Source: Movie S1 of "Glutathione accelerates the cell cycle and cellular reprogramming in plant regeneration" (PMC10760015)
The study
The authors build cell cycle phase markers for the Arabidopsis root tip and use single-cell RNA sequencing and live imaging to study the cell cycle in normal growth and in regeneration after injury.

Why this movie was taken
It belongs to the description of uninjured roots in normal (homeostatic) growth. The seedling, 7 days post germination, carries the three-colour reporter PlaCCI; only one colour is shown here, pCYCB1;1:NCYCB1;1-YFP (yellow), which marks cells from late G2 through mitosis. The G1 and S phase colours are not shown, so cells in those phases are dark. Single panel: a median section from a tilt light sheet time lapse (40X water objective, stacks every 10 min). The clock runs from 00:00:00 to 09:20:00; the legend calls it days:hr:min, but the 10 min interval and frame count fit hr:min:sec, about 9 h 20 min. No scale bar is given, and cell types are not labelled.

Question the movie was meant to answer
How long does the G2/M marker stay visible in individual cells, and how does this compare between cells in different parts of the root?

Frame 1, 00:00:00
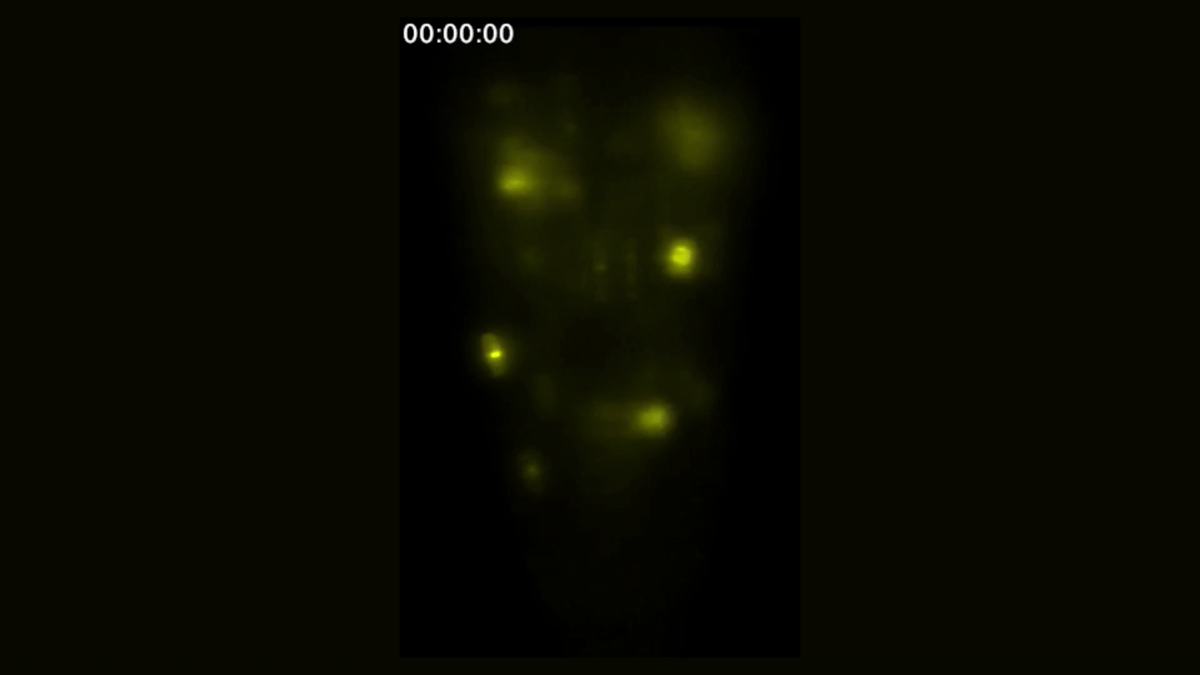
The root meristem is a set of cell files that divide largely out of step with one another, supplying the cells that later elongate and lengthen the root. NCYCB1;1-YFP reports a short part of each cycle. In plants generally, the CYCB1;1 promoter switches on in late G2, and the destruction box in the cyclin fragment lets the APC/C ubiquitin ligase mark it for proteasomal breakdown around anaphase. Each cell's signal should therefore build up and then vanish quickly, and its duration approximates late G2 plus early mitosis. The movie asks whether that duration is similar from cell to cell and across root regions.

At the start only a handful of scattered cells carry the marker, as expected of an unsynchronised population in which most cells are in G1, S or early G2. They also appear to be at different stages. One cell on the root flank has a compact bar across a dimmer, elongated cell body, probably a metaphase plate with the reporter on condensed chromosomes and spread through the cytoplasm after nuclear envelope breakdown. A cell on the opposite flank has a rounded, bright centre, more like a G2 or prophase nucleus. Narrow central cells, probably stele, are only faintly labelled. The diffuse patches are likely cells outside the focal plane, so their brightness cannot be used for staging.

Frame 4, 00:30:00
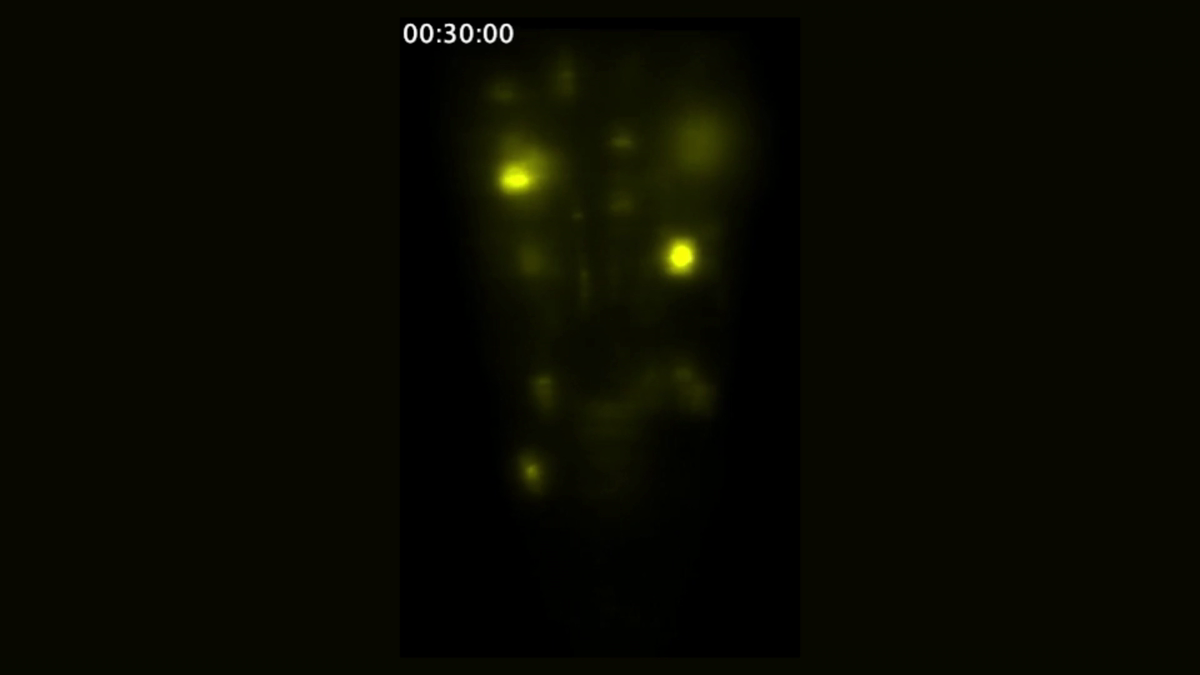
Individual cells are moving through the marker window in opposite directions: some destroy the cyclin fragment abruptly while others build it up slowly. The flank cell with the compact bar lost its NCYCB1;1-YFP within the first 10 minutes, supporting the metaphase reading. APC/C activation at the metaphase-anaphase transition probably drove its proteasomal breakdown. At 00:10 two very faint foci flank the old bar along the cell axis; they could be the daughter chromosome sets, but they barely rise above background. A cell nearer the tip darkened in the same interval, presumably by the same route. Cells close by kept their signal, and the G1 and S-phase markers of what appears to be the same root (Movie S2) do not move or change focus then, so a focus shift is unlikely.

The rounded cell on the opposite flank instead brightened steadily without dividing, as expected if synthesis outpaces breakdown in G2 or prophase. An upper flank cell also gained signal, and faint new cells appeared in several files, probably entering late G2. This asymmetry, gradual gain against sudden loss, makes disappearance the sharper time point for measuring each cell's marker duration.

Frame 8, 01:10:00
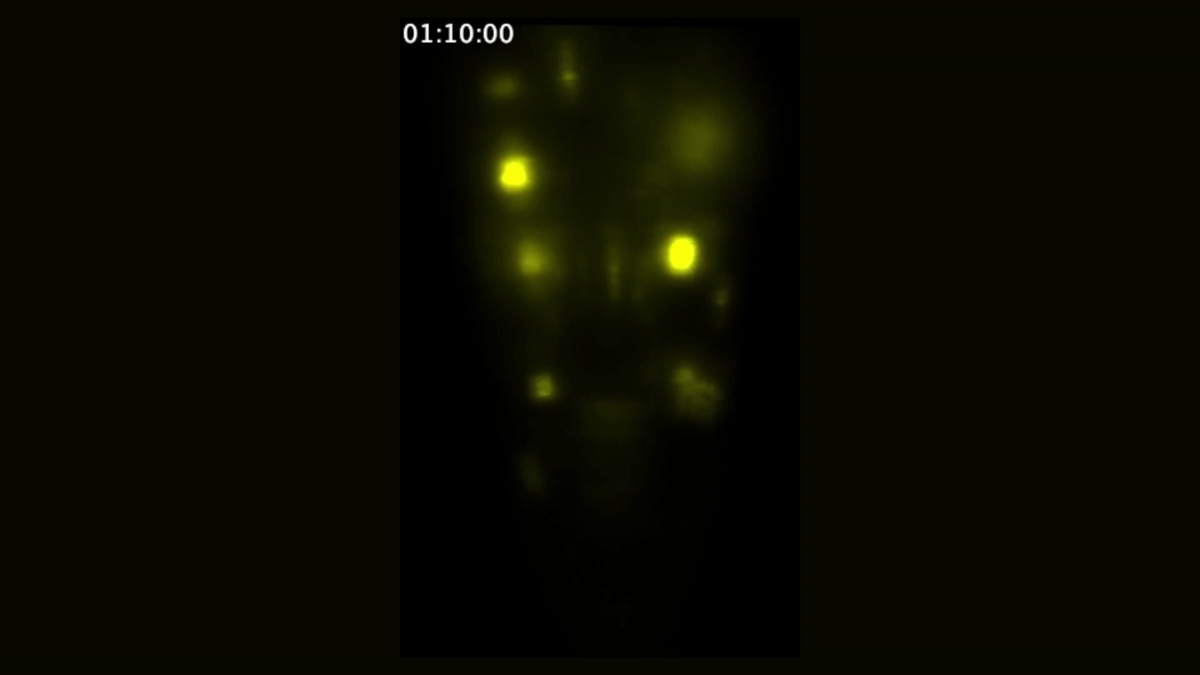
Two cells now show the exit from the marker window as a sequence: NCYCB1;1-YFP gathers into a compact bar, then disappears within one 10-minute interval. A narrow central cell, probably stele, stays elongated and faint until a short bar forms across its file at 01:00, and it is dark by 01:10. The lowest flank cell near the tip does the same with a slightly tilted bar, leaving only a dim remnant. Metaphase followed by APC/C-driven destruction fits best, although neither cell shows separating chromosomes. Two faint transverse bands higher in the centre also vanish, one after the other.

The brightest flank cell has meanwhile held its signal for the full 70 minutes, so it is probably still before anaphase. Its upper counterpart and the cell below that one keep accumulating reporter. The narrow cell was visible for only about 30–40 minutes, hinting that duration differs between cells, but its faintness may hide an earlier onset.

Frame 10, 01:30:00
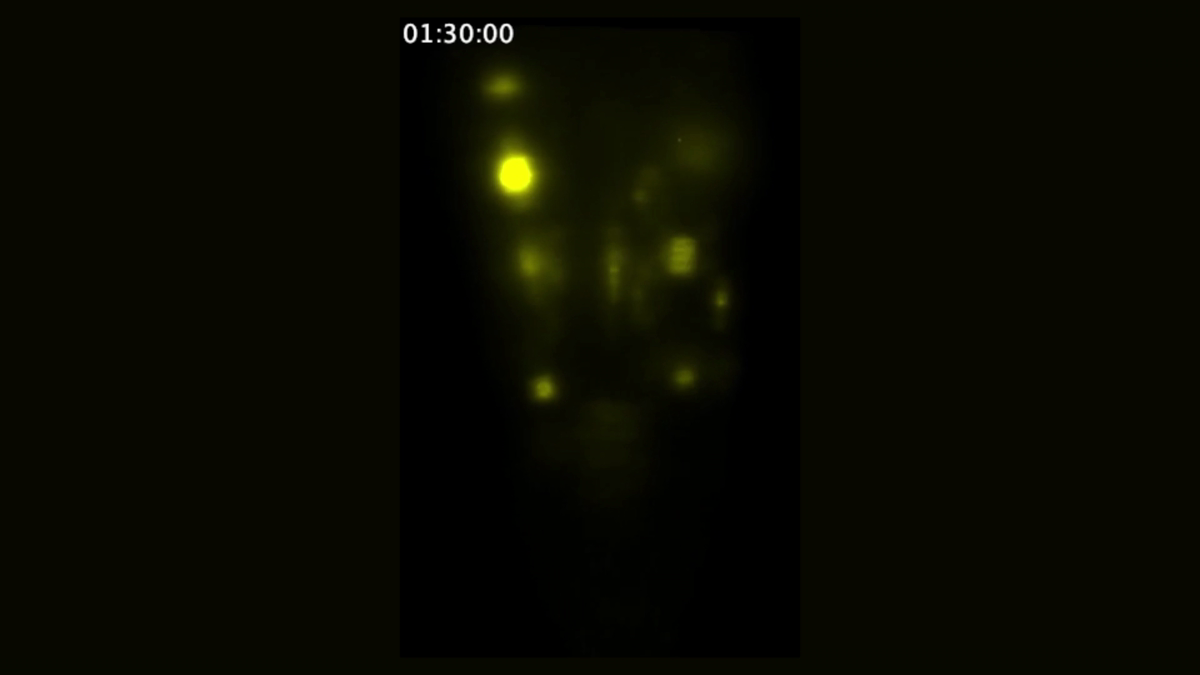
The brightest flank cell has begun to leave the marker window. It stays intense through 01:20, then loses most of its NCYCB1;1-YFP by 01:30, leaving a dim rectangle with faint transverse bands. Nuclear envelope breakdown probably spread the reporter through the cell while APC/C-driven proteolysis began. Dilution alone fits less well, because the labelled area barely grows, although saturation hides its earlier extent. The bands may be chromosomes, but separation cannot be read from them. This cell has been labelled for at least 90 minutes, with its onset before the movie.

A narrow upper central cell with a compact spot at 01:10 is dark by 01:20, repeating the condense-then-vanish sequence. Near the tip, the outer part of the flank patch fades while its neighbour persists, suggesting separate cells at different stages.

Meanwhile the opposite upper flank cell and the one above it keep accumulating reporter. Narrow cells in the centre and at the outer edge also brighten, and a faint new cell appears, so entry continues alongside exit, without synchrony.

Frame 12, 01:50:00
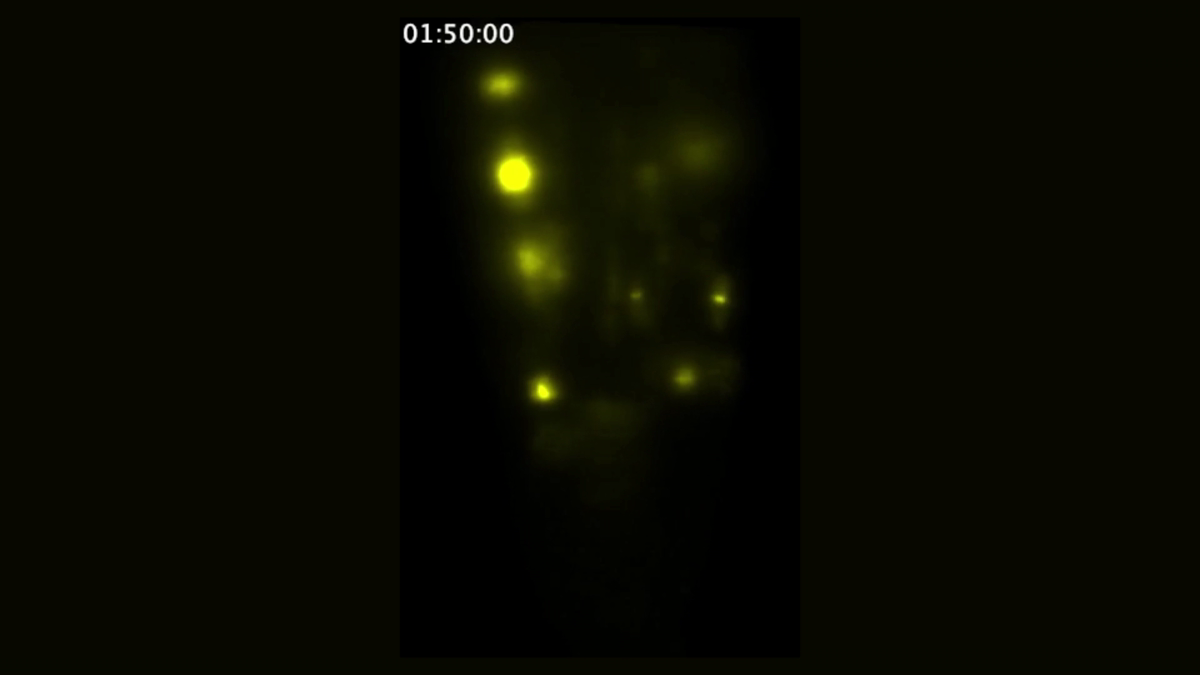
The flank cell that had begun to lose its reporter completes its exit: the banded rectangle of 01:30 is dark by 01:40, with no labelled daughters. Clearance from intense signal to background therefore took about 20 minutes or less, which strengthens the case for APC/C-driven proteolysis over dilution. Its marker lasted at least 90 minutes.

Narrow cells are following in turn. The central one, probably stele, concentrates NCYCB1;1-YFP into a short bar across a faint elongated body at 01:40 and has lost it by 01:50. Its neighbour and the outer-edge cell show similar compact bars at 01:50, probably metaphase plates, so both may soon go dark. A small upper central spot also disappears.

Near the tip, one flank cell changes from a mottled nucleus to a brighter, compact mass, probably as its chromosomes condense. The upper flank cells keep their signal, two of them still brightening, consistent with a longer stay in G2 or prophase.

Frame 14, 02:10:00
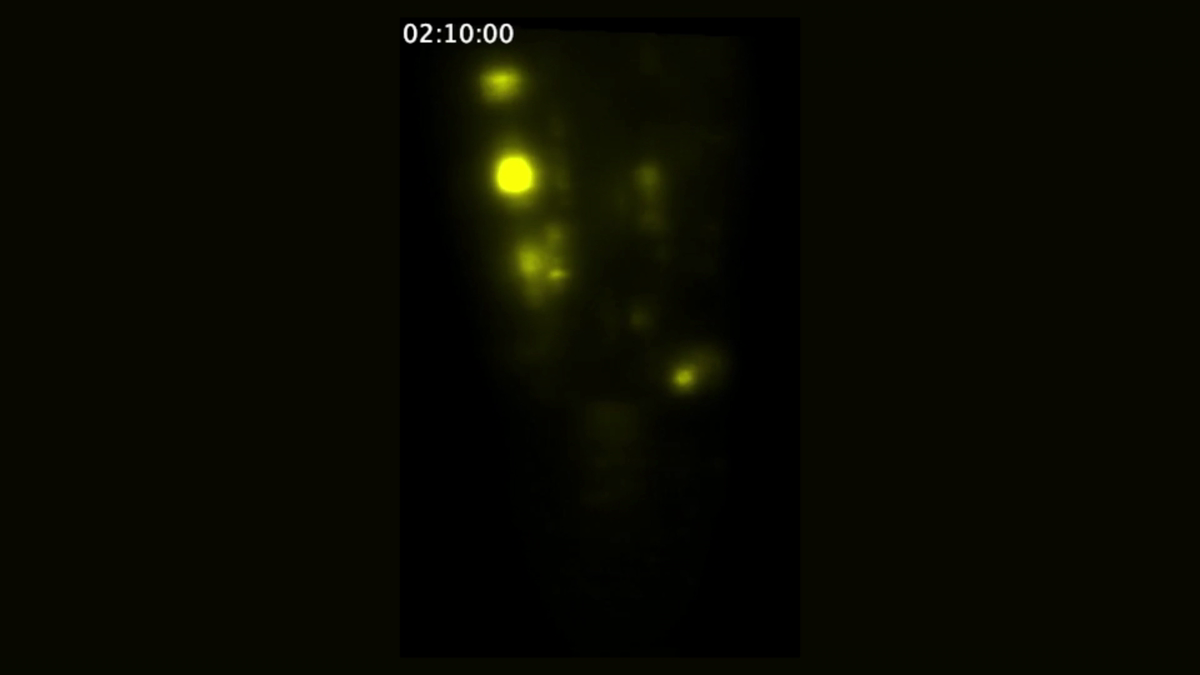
The two narrow cells caught with compact bars complete their exit, as expected if those bars were metaphase plates. By 02:00 the central cell and the outer-edge cell have both lost the bar but keep a faint, elongated body, which is nearly gone by 02:10. The chromosome-associated NCYCB1;1-YFP therefore seems to go before the last cytoplasmic pool, perhaps because destruction begins near the spindle, as described for cyclin B in animal cells. A faint round patch remains near the central cell's lower part and could be a daughter nucleus or a different cell.

The compact flank cell near the tip is still bright at 02:00, then dark at 02:10, probably another anaphase exit. Its counterpart on the opposite flank instead keeps brightening. Beside the mid-flank cell, an inner neighbour forms a transverse bar at 02:00 and still holds it at 02:10, suggesting a plate lasting at least 10 minutes. The brightest upper flank cell remains round and saturated, labelled since at least 00:30, while a narrow upper central cell starts to brighten.

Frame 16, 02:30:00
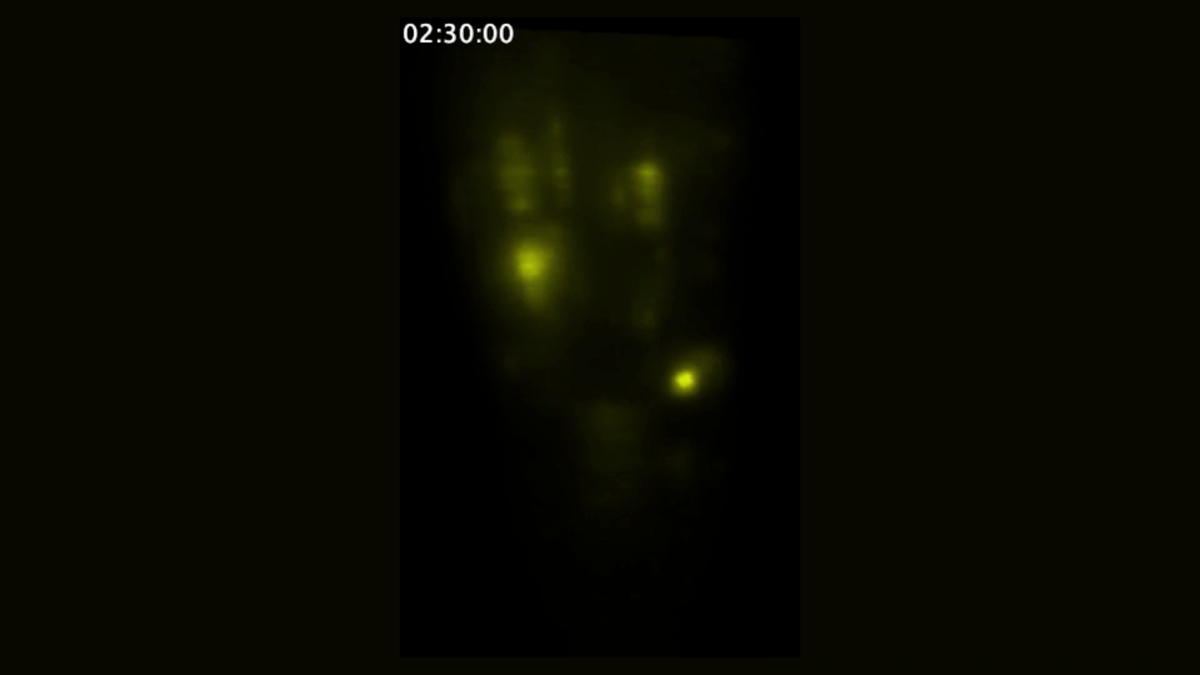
The brightest upper flank cell leaves the marker window abruptly. Its rounded, saturated NCYCB1;1-YFP persists through 02:20, but by 02:30 only a dim, elongated body with faint transverse bands remains. This repeats the earlier flank cell's exit and fits nuclear envelope breakdown releasing the reporter through the cell as APC/C-driven proteolysis removes it. The bands may be chromosomes, or another cell previously hidden by glare. Its signal rises without a gap from 00:00, so the cell was labelled for at least 100 minutes as a clear round nucleus and probably for more than 140 in all.

The cell above it, with a broad transverse band at 02:10, is dark by 02:20, probably another anaphase exit. It too had filled since the start of the movie, slowly for the first hour and then faster, so it stayed labelled for about 130 minutes. The inner mid-flank cell's bar also vanishes by 02:20, so its plate stage was visible for roughly 10–20 minutes. A small central cell nearer the tip brightens into a compact spot at 02:20, then fades.

Meanwhile, the mid-flank and near-tip flank cells keep accumulating reporter. The narrow upper central cell brightens and forms a transverse band, possibly a metaphase plate, and is still labelled at 02:30.

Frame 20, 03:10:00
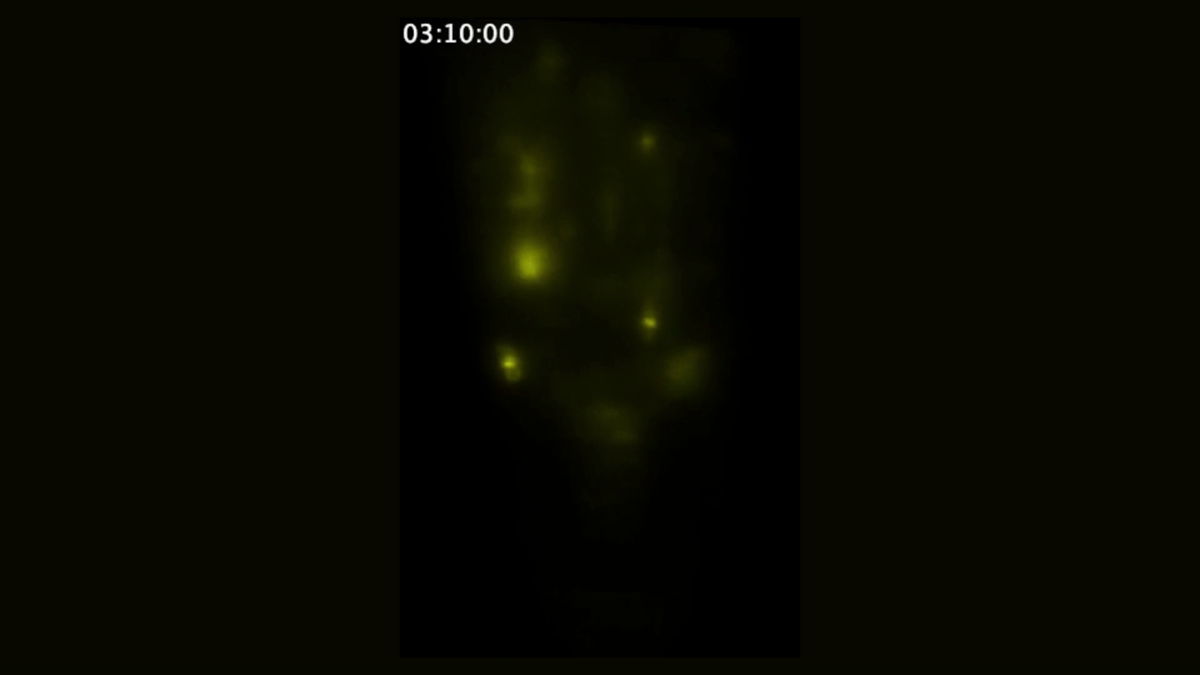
Rapid passage through the marker window now stands beside long stays. On one flank near the tip, a cell barely detectable at 02:40 builds NCYCB1;1-YFP and shows a short transverse bar by 03:00, which it still holds at 03:10 across a dimmer body. A narrow inner cell near the opposite flank goes from faint to elongated at 03:00 and condenses into a compact bar at 03:10. Both are probably metaphase plates, reached about 20–40 minutes after first visibility, although weak early signal may hide the true onset. The mid-flank cell, by contrast, stays rounded and bright throughout, probably in G2 or prophase.

The brightest near-tip flank cell accumulates reporter through 02:50, then loses its intense core by 03:00, consistent with APC/C-driven destruction. It had been visible in the same place since about 00:30, roughly 140 minutes, so a cell near the tip can stay in the window as long as one higher up. The lingering diffuse patch could be its own remnant or an out-of-focus neighbour. Higher up, the banded bodies of 02:30 have largely faded by 02:40, and a new compact spot appears at 03:10.

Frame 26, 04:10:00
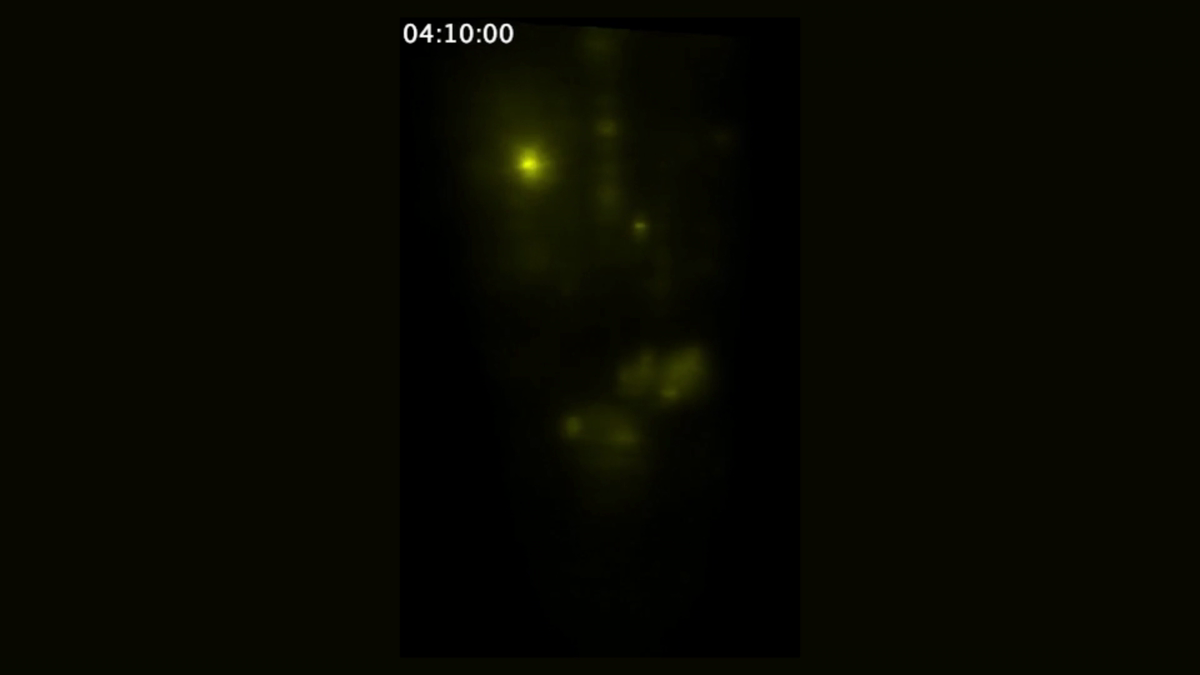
Several cells that entered the marker window at different times leave it almost together, while others keep filling, so the overlap probably reflects chance rather than synchrony. The mid-flank cell loses its rounded NCYCB1;1-YFP by 03:20 after about 160 minutes of labelling, from a faint nucleus at about 00:30, the longest stay followed so far. The near-tip flank cell and the narrow inner cell stay compact through 03:20, then go dark by 03:30, consistent with APC/C activation at anaphase. Their total visibility was only about 30–50 minutes.

A cell close to the tip gives a fuller record: it accumulates reporter from about 03:20, forms an intense transverse mass at 04:00, probably condensed chromosomes, and has lost it by 04:10, roughly 50 minutes later. Duration therefore varies even among near-tip cells.

The diffuse near-tip flank patch brightens again after 03:30, favouring a separate accumulating cell over the earlier cell's remnant. Higher up, one flank cell vanishes after 03:40, while its neighbour, labelled throughout the hour, becomes intense and compact by 04:10, possibly nearing metaphase.

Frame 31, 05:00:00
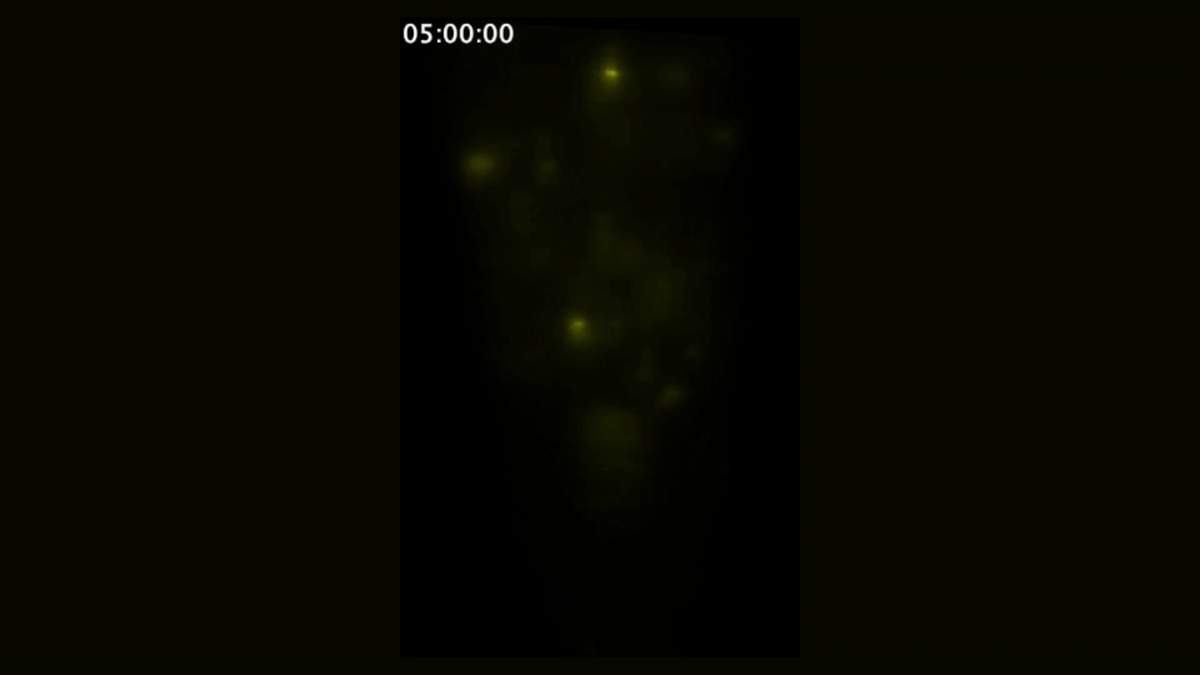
Mitotic exits cluster again while new cells enter the marker window. The intense upper flank cell loses its NCYCB1;1-YFP by 04:20, supporting the earlier suspicion that it was near metaphase. The narrow cell with a compact bar fades to an elongated body at 04:20 and is dark by 04:30, repeating the loss of chromosome-associated reporter before the cytoplasmic pool. The banded central file also disappears by 04:30, just as other faint cells appear nearby. The G1 and S-phase markers of what appears to be the same root (Movie S2) keep their position and pattern then, so a sudden focal shift is an unlikely cause.

Near the tip, a small cell brightens, condenses at 04:30 and is dark by 04:40, probably after anaphase. The outer diffuse flank patch vanishes in the same interval, but two adjacent cells remain: one condenses to an intense spot at 04:50 and clears by 05:00, while the other dims more gradually.

Farther from the tip, an upper central cell goes from faint at 04:30 to a bright bar at 05:00, and a mid-root cell condenses about 20 minutes after first detection. An outer flank cell accumulates reporter more slowly, still without a plate.

